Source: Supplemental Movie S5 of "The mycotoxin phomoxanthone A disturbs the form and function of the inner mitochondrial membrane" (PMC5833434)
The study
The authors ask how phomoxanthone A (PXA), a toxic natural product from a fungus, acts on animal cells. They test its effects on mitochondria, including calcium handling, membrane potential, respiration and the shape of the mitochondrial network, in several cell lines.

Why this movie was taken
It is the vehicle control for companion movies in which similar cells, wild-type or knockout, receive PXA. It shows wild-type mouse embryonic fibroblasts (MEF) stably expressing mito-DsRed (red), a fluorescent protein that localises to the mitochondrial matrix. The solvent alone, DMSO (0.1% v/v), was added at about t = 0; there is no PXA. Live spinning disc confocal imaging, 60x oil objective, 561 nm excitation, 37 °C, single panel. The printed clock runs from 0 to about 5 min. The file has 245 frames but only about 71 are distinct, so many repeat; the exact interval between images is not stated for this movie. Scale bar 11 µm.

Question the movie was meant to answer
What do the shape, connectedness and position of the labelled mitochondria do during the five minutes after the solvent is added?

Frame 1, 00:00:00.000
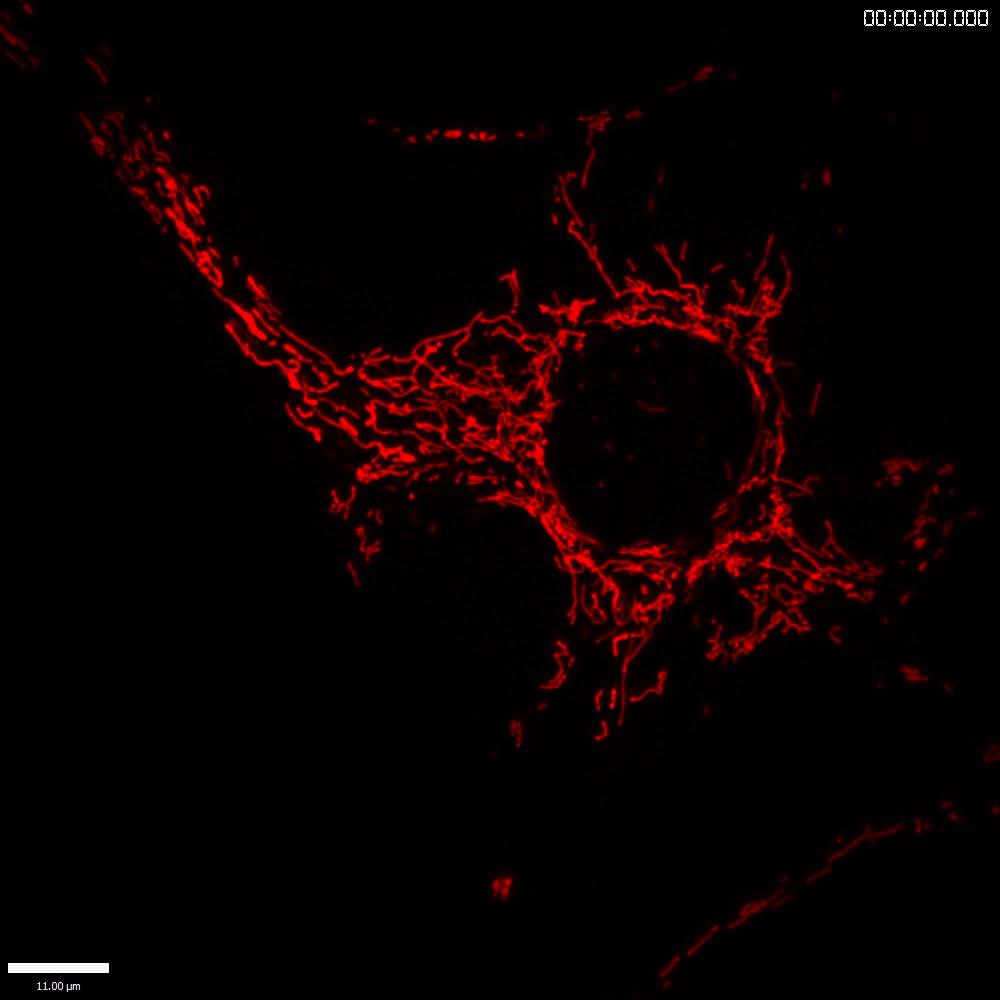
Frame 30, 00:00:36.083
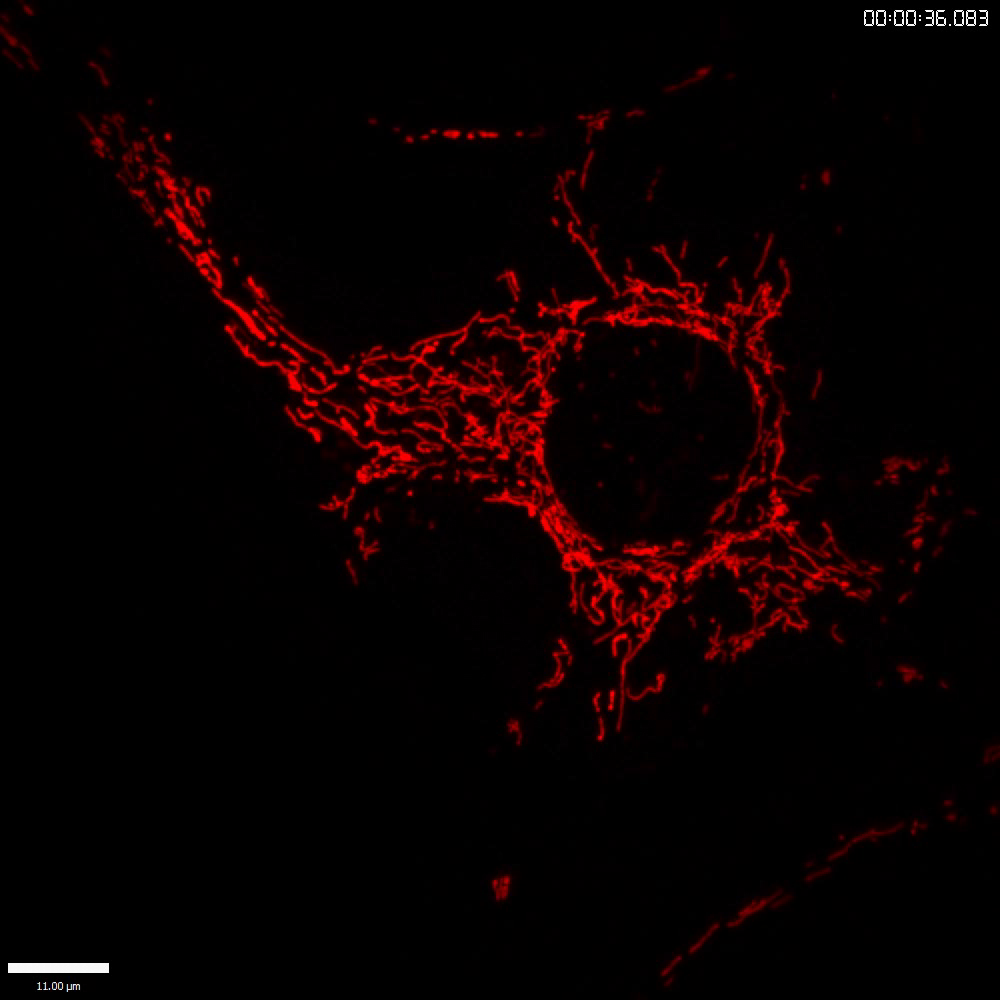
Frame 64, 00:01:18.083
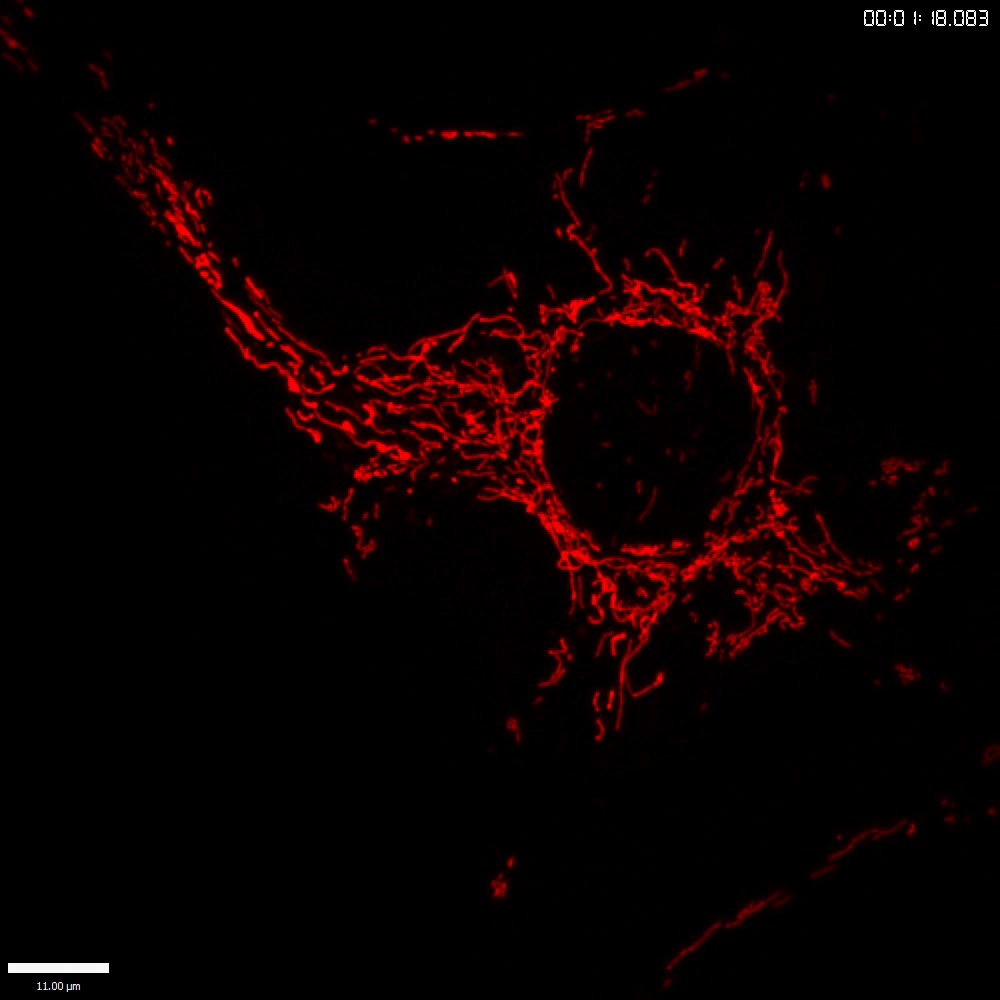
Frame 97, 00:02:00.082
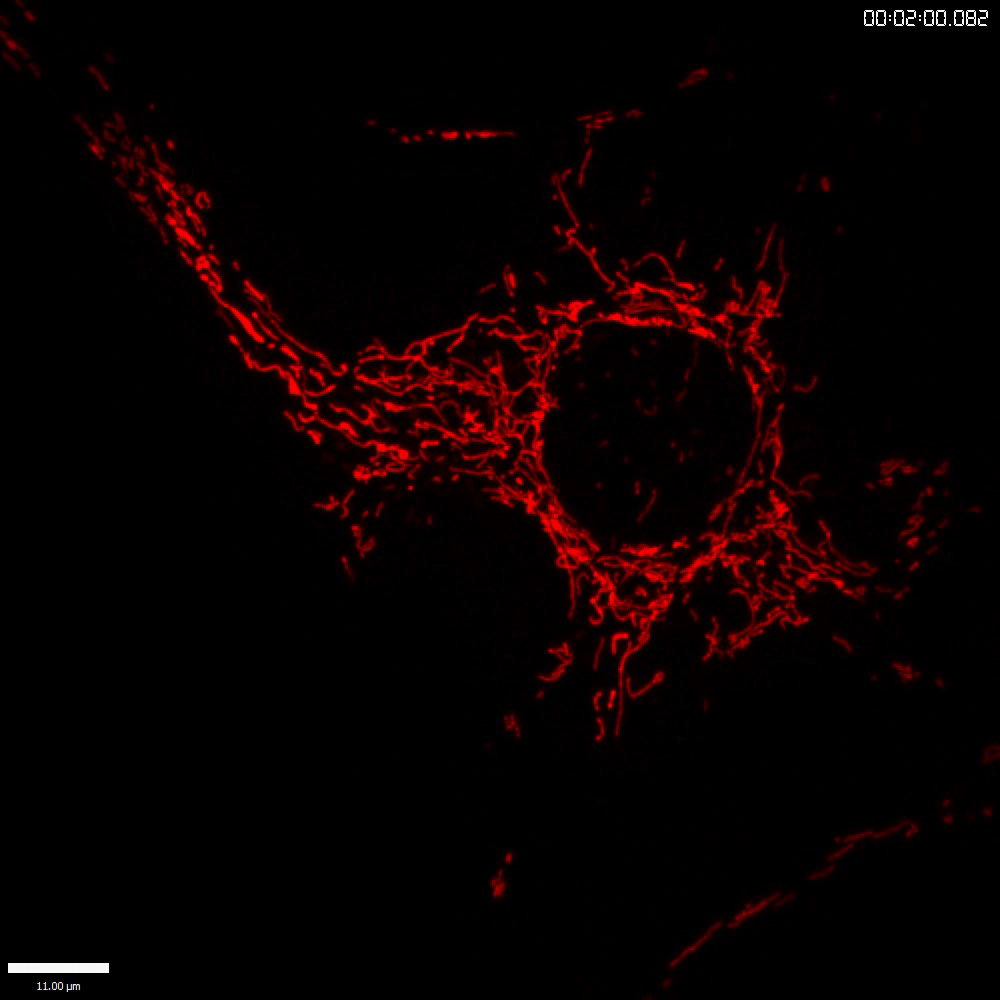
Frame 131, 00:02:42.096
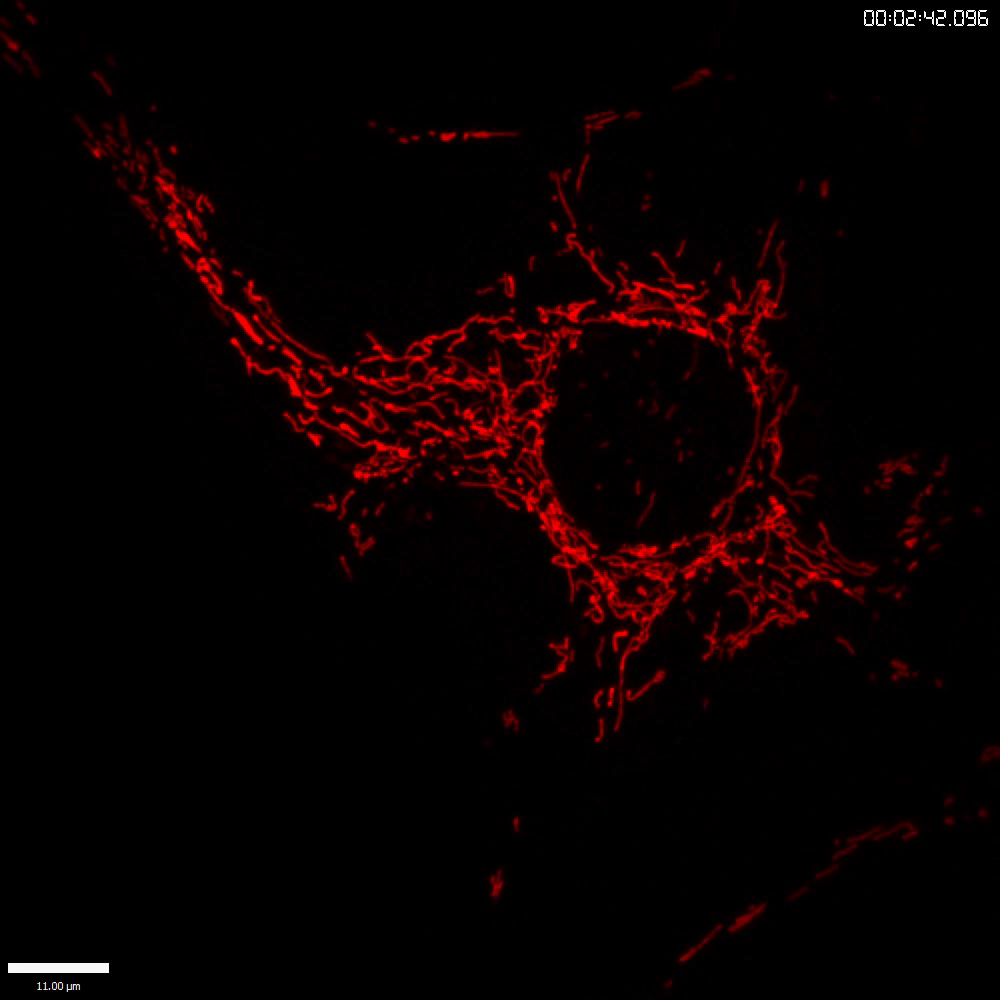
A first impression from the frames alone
Process mitochondria creep toward the cell body together, faster in the second half, in a vehicle control. Seen: mitochondria in the long process keep their order and spacing but shift about 2 µm toward the cell body. The measured rate rises from about 0.15 to about 0.5 µm/min, while the cage hardly moves. Keeping neighbour order argues against independent motor runs, which would shuffle the mitochondria. Inference: they ride on a moving substrate, such as retrograde actin flow, microtubule sliding or slow retraction of the process. The late acceleration raises the possibility of a mild delayed contractile response to handling, solvent or light, which a control judged only on fragmentation would miss.

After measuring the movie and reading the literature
Mitochondria towed inward in one cell's arm
In one solvent-treated cell, the mitochondria in a long arm move together about 2 to 3 µm toward the cell body, bunching up by about 4-5%, and in the next movie of the same cell they keep doing so while a toxin breaks them into beads.

What is missing comes first. This is one process of one cell. The cell edge and cytoskeleton are unlabelled, nothing was inhibited, and no frame precedes the solvent. The driver, and whether the solvent matters, cannot be decided here. No second cell repeats the movement: S8's process moves irregularly and S7 has none.

Within that limit the reader was right about the movement. All 85 tracked patches of the process move toward the cell body, the distal ones by about 2.1 µm raw or 2.5-2.65 µm against the cage or a neighbouring row, and none of 585 neighbouring pairs changes order. Stage drift cannot do this.

Two refinements change the meaning. First, the shift is graded, falling from tip to neck. This equals 3.4-4.8% shortening in five minutes, needs no reference, and is partly concentrated at the neck. Synthetic shifts show that the tracker separates uniform from graded movement. The array also swings sideways together by about 0.7 µm. Separate motor runs would shuffle mitochondria and would not carry them sideways together. A shortening process with mitochondria embedded in it fits best, though microtubule flow that slows toward the soma would look similar. Two other peripheral groups move inward and two do not, so the whole cell is not contracting.

Second, a third to a half of the "late acceleration" is early drift of the whole field against the creep, also present at the start of S6. Corrected speed goes from about 0.4 to 0.6-0.7 µm/min. That remaining rise is real and unexplained.

S6, the toxin movie, opens on the same cell: 179 patches match with median correlation 0.83, against 0.34 for mismatched places. The legends do not say so. There 28 of 28 distal patches continue inward at 0.4-0.58 µm/min, in order, while the mitochondria bead. Late frames lose focus, but the first three minutes alone give 1.5 µm. In this cell the pull did not need a connected network. The lack of further acceleration argues against a building response to solvent, but not against a steady effect of handling or light.

The paper's text, Figs 3, 7, 8, S4-S6 and legends that I saw treat fragmentation and physiology, not movement. Mitochondria riding a moving cytoskeleton are known in axons, and microtubules flow back in neurites at 0.53 µm/min. This is an ordinary case in a new cell type. Its use is a caution: S5 and S6 are one cell in sequence, already creeping before the toxin. An edge, actin and microtubule label with a true baseline would decide the driver.

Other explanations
1. Stage drift: excluded as cause of the shift (cage and neighbours disagree with it; the gradient needs no reference). It does explain a third to a half of the raw acceleration: first-minute cage drift -0.18,-0.11 µm (x,y) in S5 and -0.15,-0.06 in S6. That this is settling is inferred.
2. Independent dynein runs: about 5%; order kept, sideways movement shared.
3. Uniform microtubule sliding: disfavoured by the gradient. Microtubule flow that slows toward the soma is not excluded, about 20%; no microtubule label.
4. Contractile response to DMSO, handling or light: test missing (no baseline, no no-solvent movie). As a steady cause not excluded. A late, building response is disfavoured: corrected speed is already about 0.4 µm/min in the first minute and does not keep rising in S6 (0.58, 0.53, 0.40, 0.52, 0.51). But the residual rise within S5 fits it.
5. Focus change: about 3% for S5; shapes persist, sharpness steady. It does affect late S6.

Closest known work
Nearest: PMC5544698 (opened, passages): docked mitochondria track bulk microtubule movement in chick and Aplysia axons (r-squared 83%), with some neurites retracting (-6 and -30 µm/h, i.e. 0.1-0.5 µm/min). Same: mitochondria ride a moving cytoskeleton, similar speed. Differs: neurons, mostly forward.
PMC3823856 (opened, passages): docked mitochondria as markers of a stretching meshwork; opposite sign.
PMC9635824 (opened, passages): microtubules flow back in young neurites at 0.53 µm/min, even without retraction; same direction and speed, neurons.
PMC10008531 (opened, keyword passages): cytoskeletal scaffolding of mitochondria; no towing in passages read.
PMC10881163 (abstract only): fibroblasts retract a narrow trailing edge.
Left as new: only the fibroblast instance, and its continuation through PXA fragmentation in one cell.

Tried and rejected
Step-1 tracking under-reads the tip shift (2.0 against 2.8 µm); steps of 2 and 5 used, with synthetic controls. PXA halting the creep: rejected. S8 as an untreated baseline: tip in by 3.4 µm at 6 min (about 2.5 relative to another strand), back to about 1 at 10 min, while a neighbouring fragment went the other way; not a repeat. Continued acceleration in S6: not found.

